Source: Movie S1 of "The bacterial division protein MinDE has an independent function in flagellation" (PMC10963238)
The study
The authors ask whether the Min system of Escherichia coli (MinC, MinD, MinE), known for placing the division ring at mid-cell, also has any part in motility and flagella. They compare wild-type cells, cells lacking the min genes, and such cells carrying a minCDE plasmid.

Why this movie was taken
It belongs to a set of three live-cell movies, one per strain. The file is captioned only "Movie S1"; from the order in the text it should be the wild-type lab strain MG1655, but no label in the frames names the strain. Cells were grown in LB at 37 °C to mid-log phase, given 1 mM IPTG for 2 h with gentle shaking (60 rpm), and 2 µl of culture was put on a glass slide (Zeiss Cell Discoverer, 50× water-immersion lens). Single panel, greyscale, no fluorescent marker mentioned; it looks like transmitted light with cells in black-and-white relief, but the contrast method is not stated. Printed clock from 0 to 4 min 21.881 s; frame interval not stated. Scale bar 5 µm.

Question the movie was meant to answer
How much, and in what way, do cells of this strain move under these conditions?

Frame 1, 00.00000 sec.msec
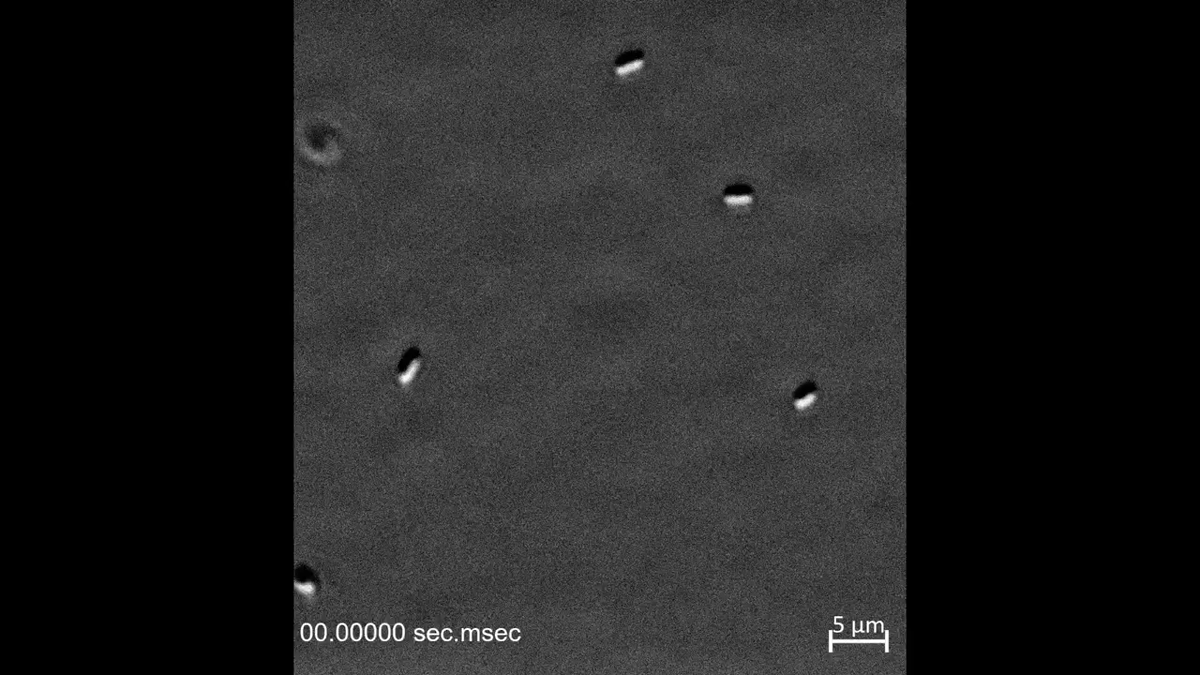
Escherichia coli swims by turning several long helical flagella, each driven by a rotary motor that protons power as they flow through its stator units. From other work, counterclockwise rotation gathers the filaments into a bundle that pushes the cell forward in a run, and a clockwise switch in one or more motors loosens it and produces a tumble. The Min system acts elsewhere: MinD and MinE oscillate from pole to pole on the membrane, keeping the division inhibitor MinC away from mid-cell so that FtsZ assembles there. The experiment asks whether that system also bears on flagella and swimming, and this movie, probably the wild type, should supply the baseline.

At time zero the cells are sparse, so each one's movement can be followed without much collision. Four whole cells are short single rods of roughly 2–2.5 µm, pointing in different directions, with a fifth cut by the field's edge. None is a filament or shows an obvious minicell, which fits working division placement but cannot prove the genotype. A blurred ring is probably a cell or particle at another depth. Flagella are too thin to see here, and a single frame cannot separate swimming cells from drifting or stuck ones; displacement and turning in later frames must do that.

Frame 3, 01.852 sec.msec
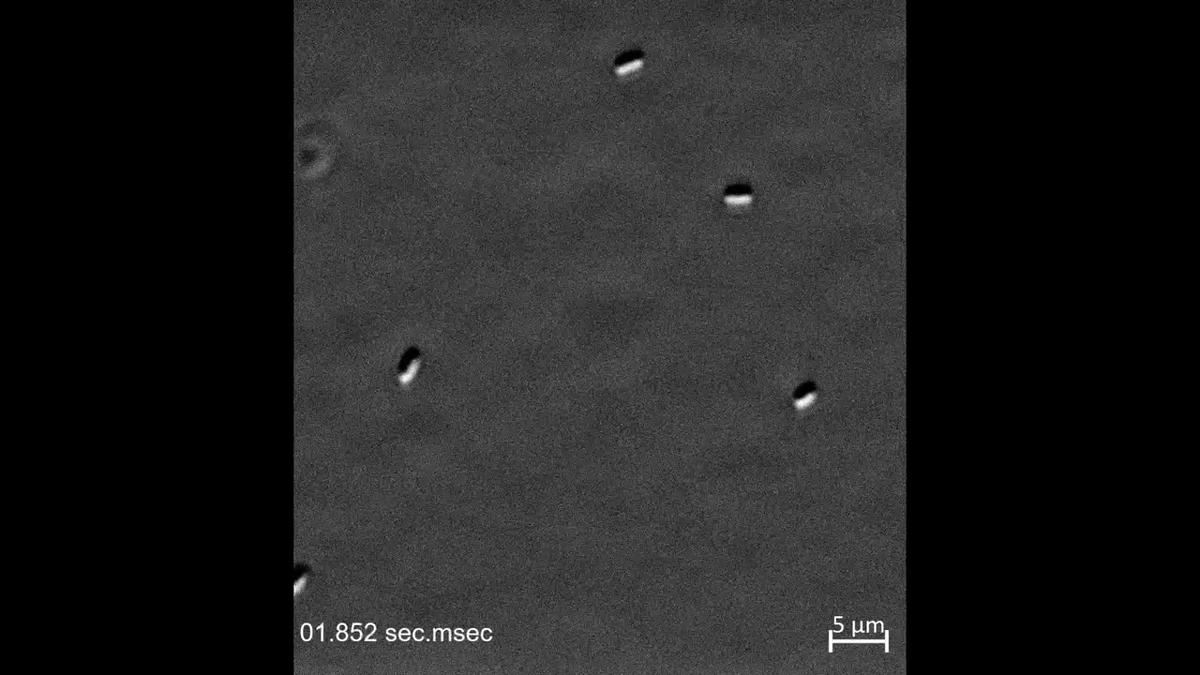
The four whole cells are held on the surface, probably by adhesion to the glass, rather than just resting between runs. Each keeps its position and angle over 1.85 s, whereas a free rod this size with idle motors should still be jostled by about a micrometre and turn noticeably. Their stillness therefore says little about their flagella: a glued body cannot swim even if its motors turn.

The edge cell is freer. Its visible end has swung to a different tilt and slightly less of it remains in the field, so it may be pivoting about an attachment point, driven by a flagellar motor or only by thermal motion; two time points cannot decide.

The out-of-focus object has shifted about 1.5 µm, so it is suspended in the liquid. That is within reach of diffusion or slow drift, and far below the tens of micrometres that a typical E. coli run would cover, so no swimming is demonstrated yet.

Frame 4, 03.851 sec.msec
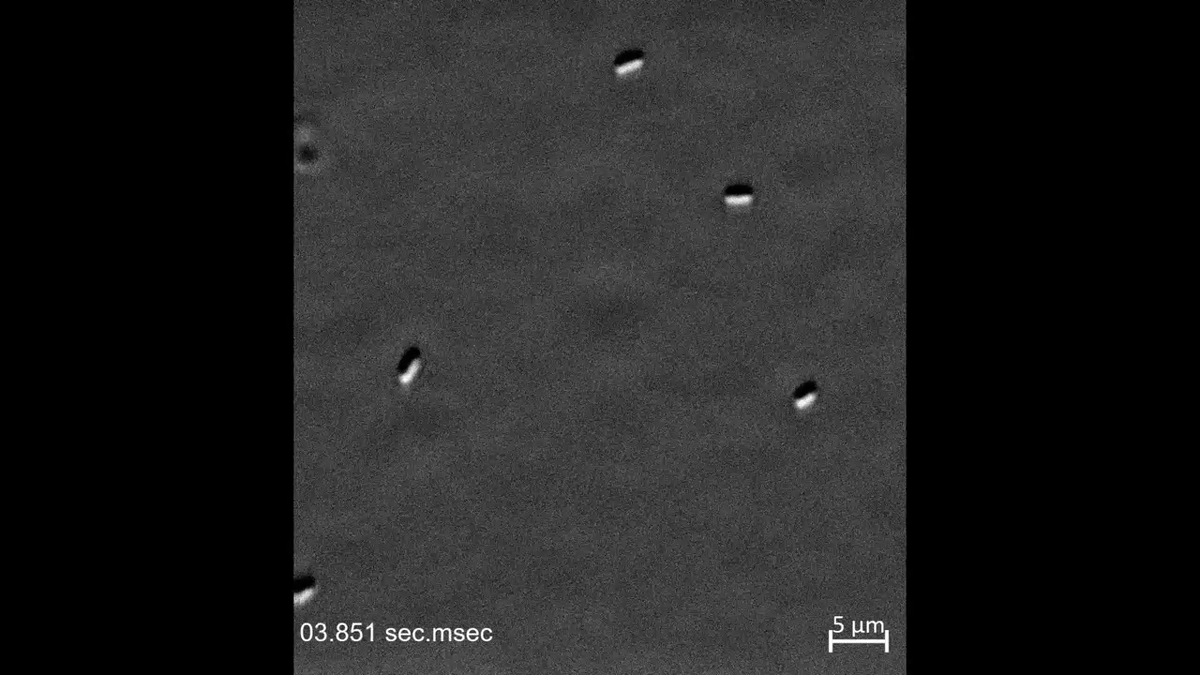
The four whole cells remain held to the glass: over a further 2 s each keeps its place and angle, which strengthens the adhesion reading and still reveals nothing about whether their motors turn.

The edge cell is moving its whole body. Its visible part has shifted about 1 µm, turned to a shallower tilt and brought more of its length into the field. Because the portion at the border moved too, my earlier idea of a pivot about a fixed point looks less likely; the cell is probably free near the surface or only loosely tethered. A displacement this small is what thermal motion gives a rod of this size in 2 s, while a sustained run, typically about 20 µm/s in other work, would have carried it out of view.

The suspended object has moved by under 1 µm, and its smaller, sharper ring suggests it has also changed depth, as diffusion or slow settling would do. Swimming remains undemonstrated.

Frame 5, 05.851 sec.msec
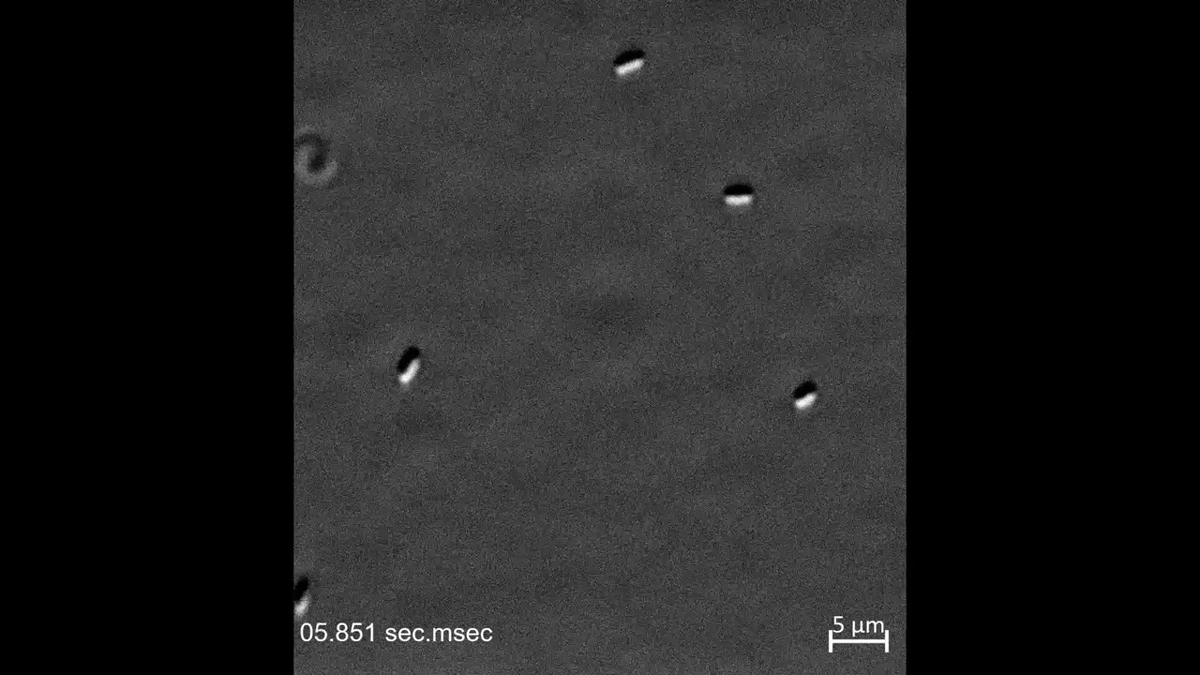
The edge cell is rotating without going anywhere: in 2 s it has swung roughly 40° to a steep tilt, while its visible part has shifted by only about half a micrometre and withdrawn slightly from the field. It has stayed in focus and in much the same place for nearly 6 s, so it is probably confined close to the glass, perhaps by a loose attachment. That makes the tether I played down last time plausible again. Thermal rotation alone could turn a free rod this size by about this much in 2 s, so the swing is no proof of a working motor; steady turning in one direction would be better evidence, and these widely spaced samples do not show it.

The suspended object has moved about 1 µm, and its broader, swirl-like blur indicates another change in depth. The uneven shape hints at a tilted rod, so probably a cell, but its pace still fits diffusion. The four adhered cells remain fixed, so swimming is still undemonstrated.

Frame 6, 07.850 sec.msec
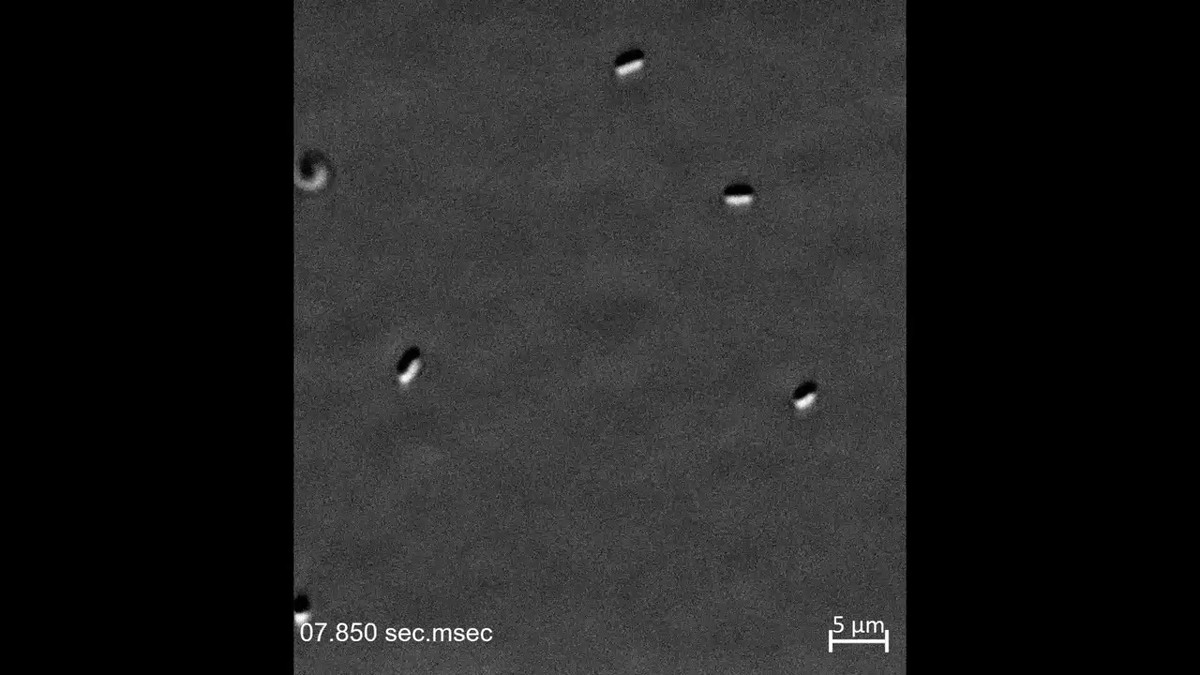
The edge cell is still changing position and orientation without leaving. Its visible part has shifted about 1 µm along the border, and the steep rod has become a compact shape. Either the cell has turned so that only one end reaches into view, or it has tipped up on a pole; the cut-off body does not allow a choice. Staying within a micrometre or two for nearly 8 s fits a loose tether or thermal wandering near the glass better than a run. In other work, cells tethered by one flagellum spin several times per second, so samples 2 s apart could hide whole turns and cannot reveal a motor's direction or speed.

The suspended object has moved about 1 µm again and its comma-shaped blur has tightened, so it has probably come nearer the focal plane, still at a diffusive pace. The four adhered cells have not measurably moved. After nearly 8 s, no cell in view has shown directed swimming.

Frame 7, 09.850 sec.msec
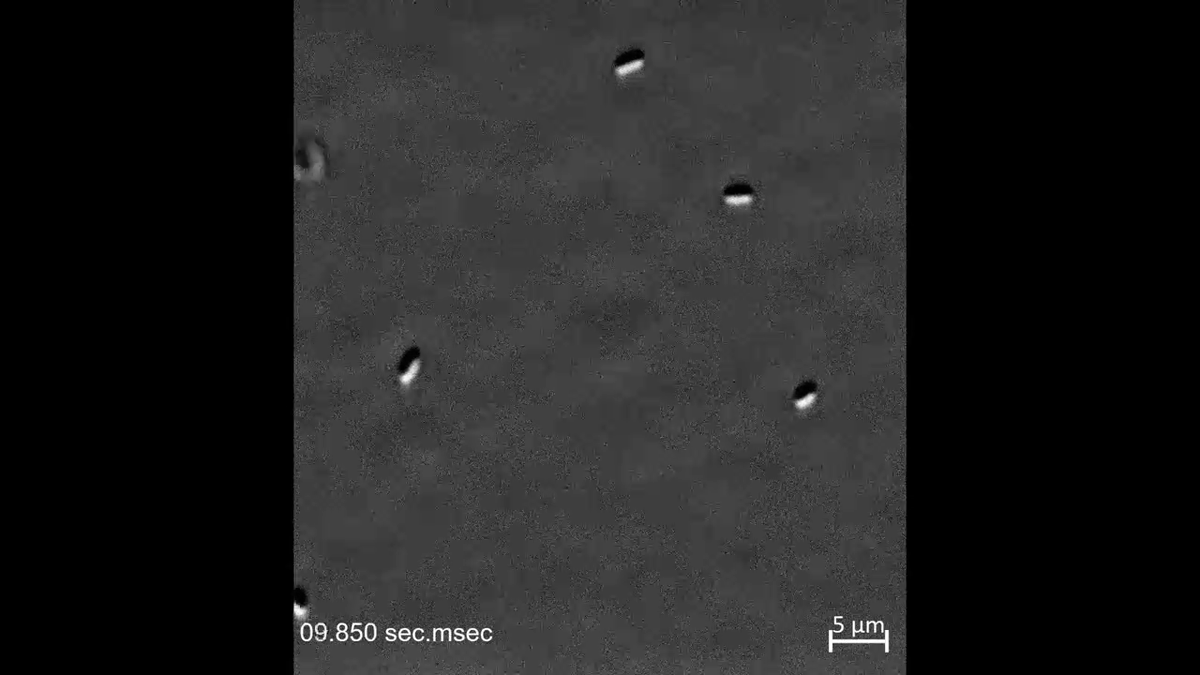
The suspended object, probably a cell, is still wandering at the pace of passive diffusion. It has shifted about 1 µm in 2 s and reached the field's border, and its blur is now fainter and less compact, so it has probably left the focal plane again, though heavier compression in this frame exaggerates the fading. Steps of 1 µm or so per 2 s imply a diffusion coefficient of roughly 0.1-0.3 µm²/s, about what thermal motion gives a body the size of E. coli with no help from flagella.

The edge cell has moved only about half a micrometre along the border and leans slightly, so it stays confined without a detectable motor-driven pattern.

The four adhered cells remain fixed. The field is about 53 µm wide, so a swimmer at 20 µm/s would take nearly 3 s to cross it fully. Samples every 2 s should catch many such crossings, but could miss short cuts across a corner or cells swimming at other depths.

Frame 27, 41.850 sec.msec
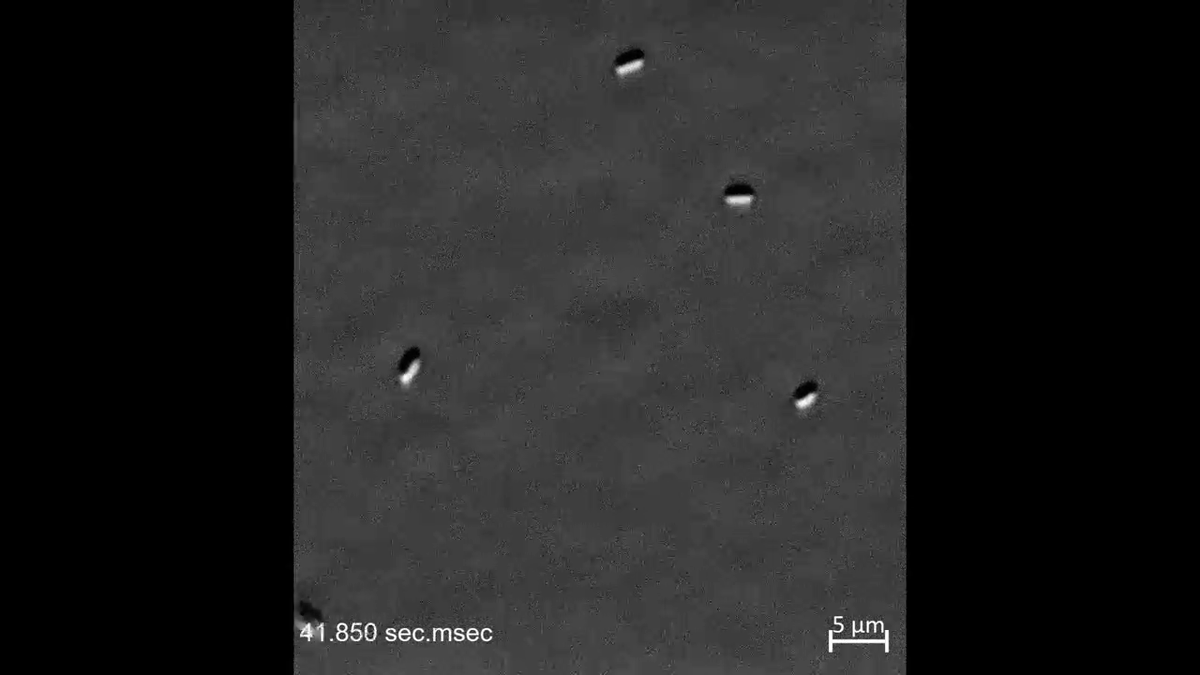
The two loose bodies go on wandering without swimming, and both now move in depth. The edge cell blurs and fades by about 20-26 s, sharpens again near 30 s, then dims once more as a tilted dark shape, though heavy compression here makes its outline unreliable. My earlier point that it stays in focus close to the glass therefore needs correcting: it rises or tips repeatedly. Even so, it remains within about 2-3 µm for nearly 42 s, whereas free diffusion at the rate I estimated would typically carry it about 5 µm. That mildly favours a loose tether, but chance could also explain it.

The suspended object, probably a cell, drifts about 4 µm along the border over some 15-20 s, still a diffusive pace. It then sharpens as it reaches the border at 32-34 s and is gone by 36 s, so it has probably come into the focal plane and slipped out of the field rather than blurred away.

The four adhered cells lie at 42 s where they lay at 10 s, so their attachment outlasts any ordinary pause. The recording hardly refreshes their part of the image between about 12 and 30 s, so small, reversed movements then could be hidden. No cell shows a run in the moments sampled.

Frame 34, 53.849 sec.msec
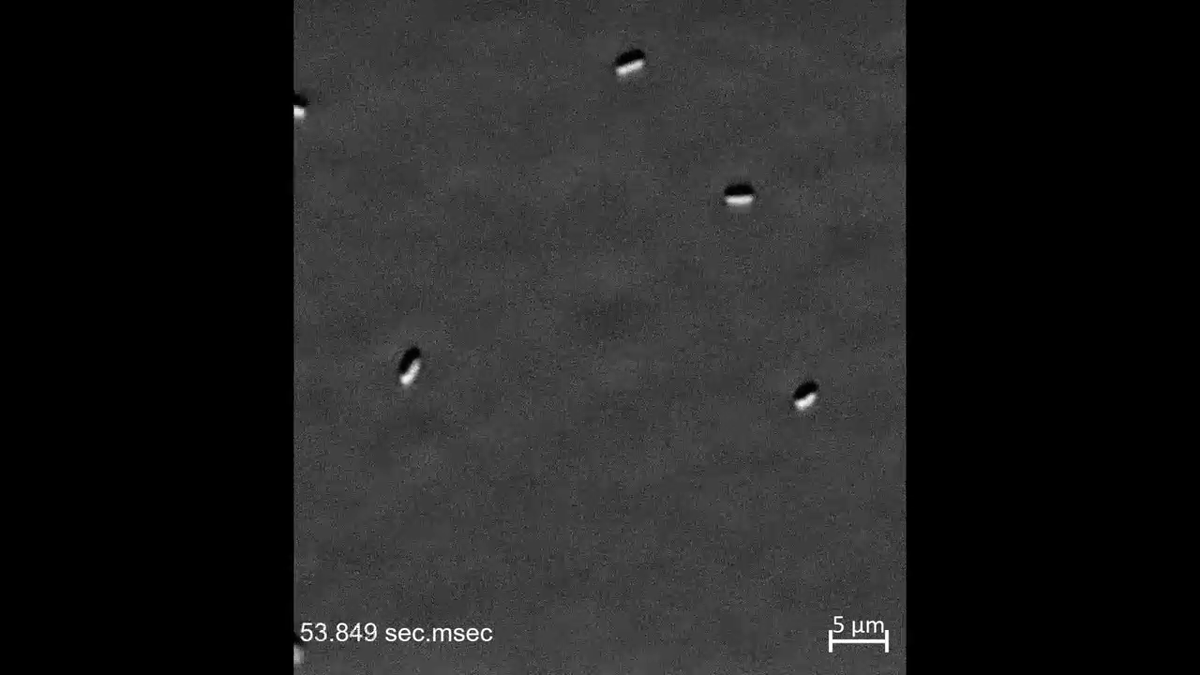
The edge cell now looks like a loose cell wandering thermally rather than a tethered one. It slips mostly out of view, leaving little or nothing visible around 50-52 s, and a sharp end then shows about 3 µm further along the same border by 53.8 s. If this is the same cell, as seems probable, the loose tether I favoured last time is now less likely. Free diffusion at the rate I estimated would carry a cell about 3 µm in 12 s, so the shift needs no flagellar thrust.

A second cell has edged in at the same border, far from the first. A trace shows near 50 s, and by 53.8 s about 1 µm of it lies inside the field in good focus. It enters within about 2 µm of where the suspended body left some 16 s before, so it may be that cell returning, or a newcomer; with its path hidden, I cannot tell. Its slow appearance also fits diffusion.

The four adhered cells remain fixed, and no run is visible.

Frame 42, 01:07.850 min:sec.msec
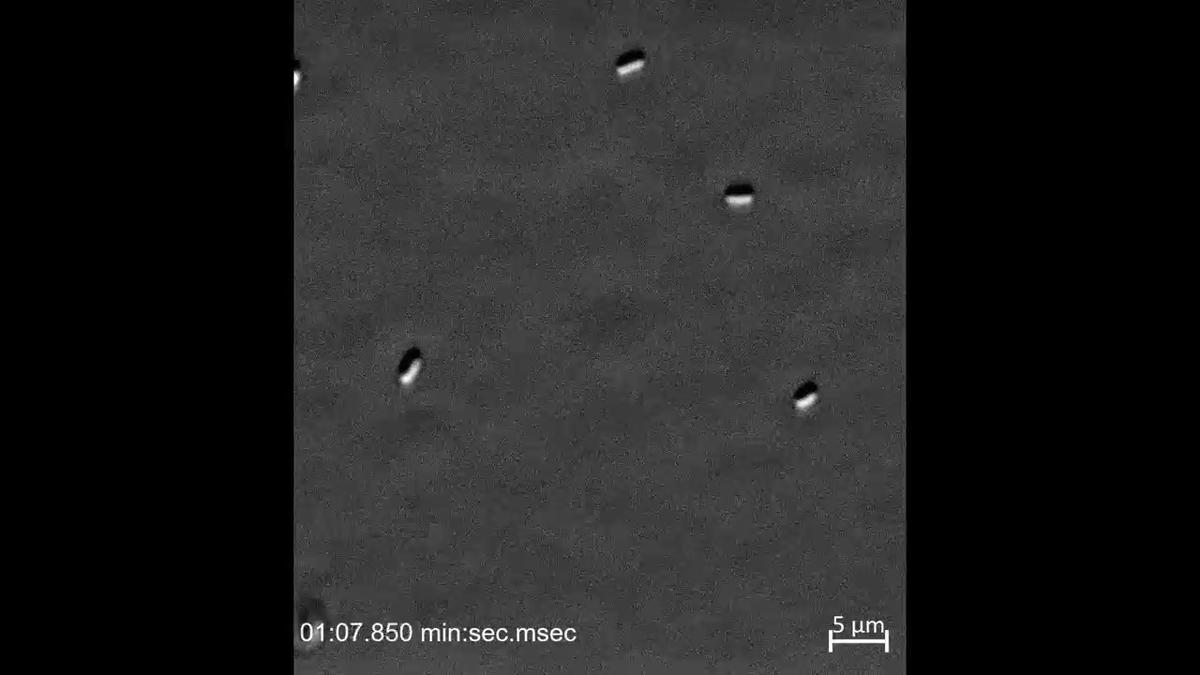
The two loose cells at the border move freely, yet neither swims in any visible way. One, probably the newcomer, comes fully into view by about 60 s, looking first like a tilted rod and then like a compact, blurred spot, as though tipped toward upright or out of the focal plane. It then slips back across the border it came from, ending about 2.5 µm along from its start. A reversing path this short, with tumbling and changes of depth, is what thermal motion would give in 14 s; a run would not turn back within a couple of micrometres.

The other cell stays at the border until about 66 s, then appears inside the field as a faint ring, so it has changed depth. Its last 2 s step, roughly 2–3 µm, is larger than typical for diffusion. Weak propulsion or a local flow is possible, but blur and the overlying clock make the step uncertain, and it is far short of the roughly 40 µm of a steady run.

The four adhered cells are unchanged after 68 s.

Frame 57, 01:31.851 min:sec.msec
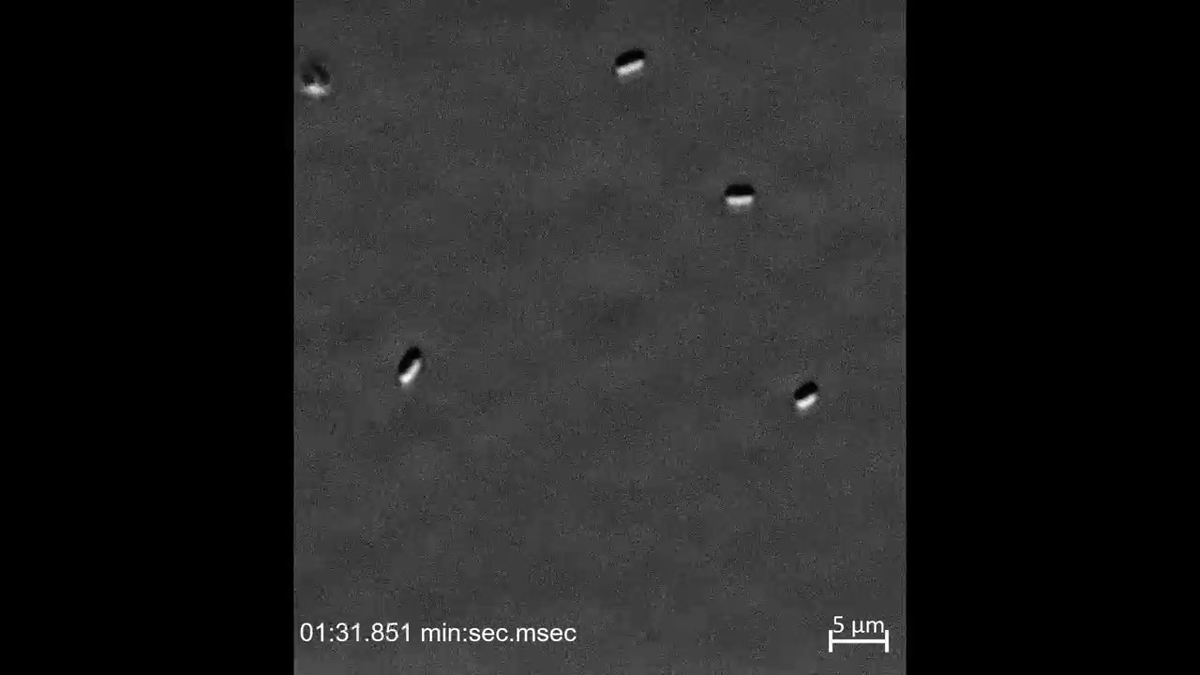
The loose cell that had slipped to the border is wandering in view again by what looks like thermal motion. It is sharp at 72 s, and then its outline changes from curved and ring-like to a tilted rod near 80 s and back to a blurred shape, so it keeps changing depth and is probably turning. It moves about 3 µm along the border by 82 s and retraces nearly all of this by 88 s, gaining only about 2 µm of ground inward in 24 s; its last 2 s step is about 1 µm. Free diffusion at my earlier estimate could carry it about 3-5 µm in that time, so no flagellar thrust is needed, and a run would not reverse within so short a distance.

The other loose cell returns to the border by 72 s, about 3 µm from its previous place and apparently in better focus, and is then gone. Having moved inward and promptly back, it gives little support to the weak propulsion I raised, though its path beyond the field is unknown.

The four adhered cells remain fixed after 92 s, so their motors stay untested.

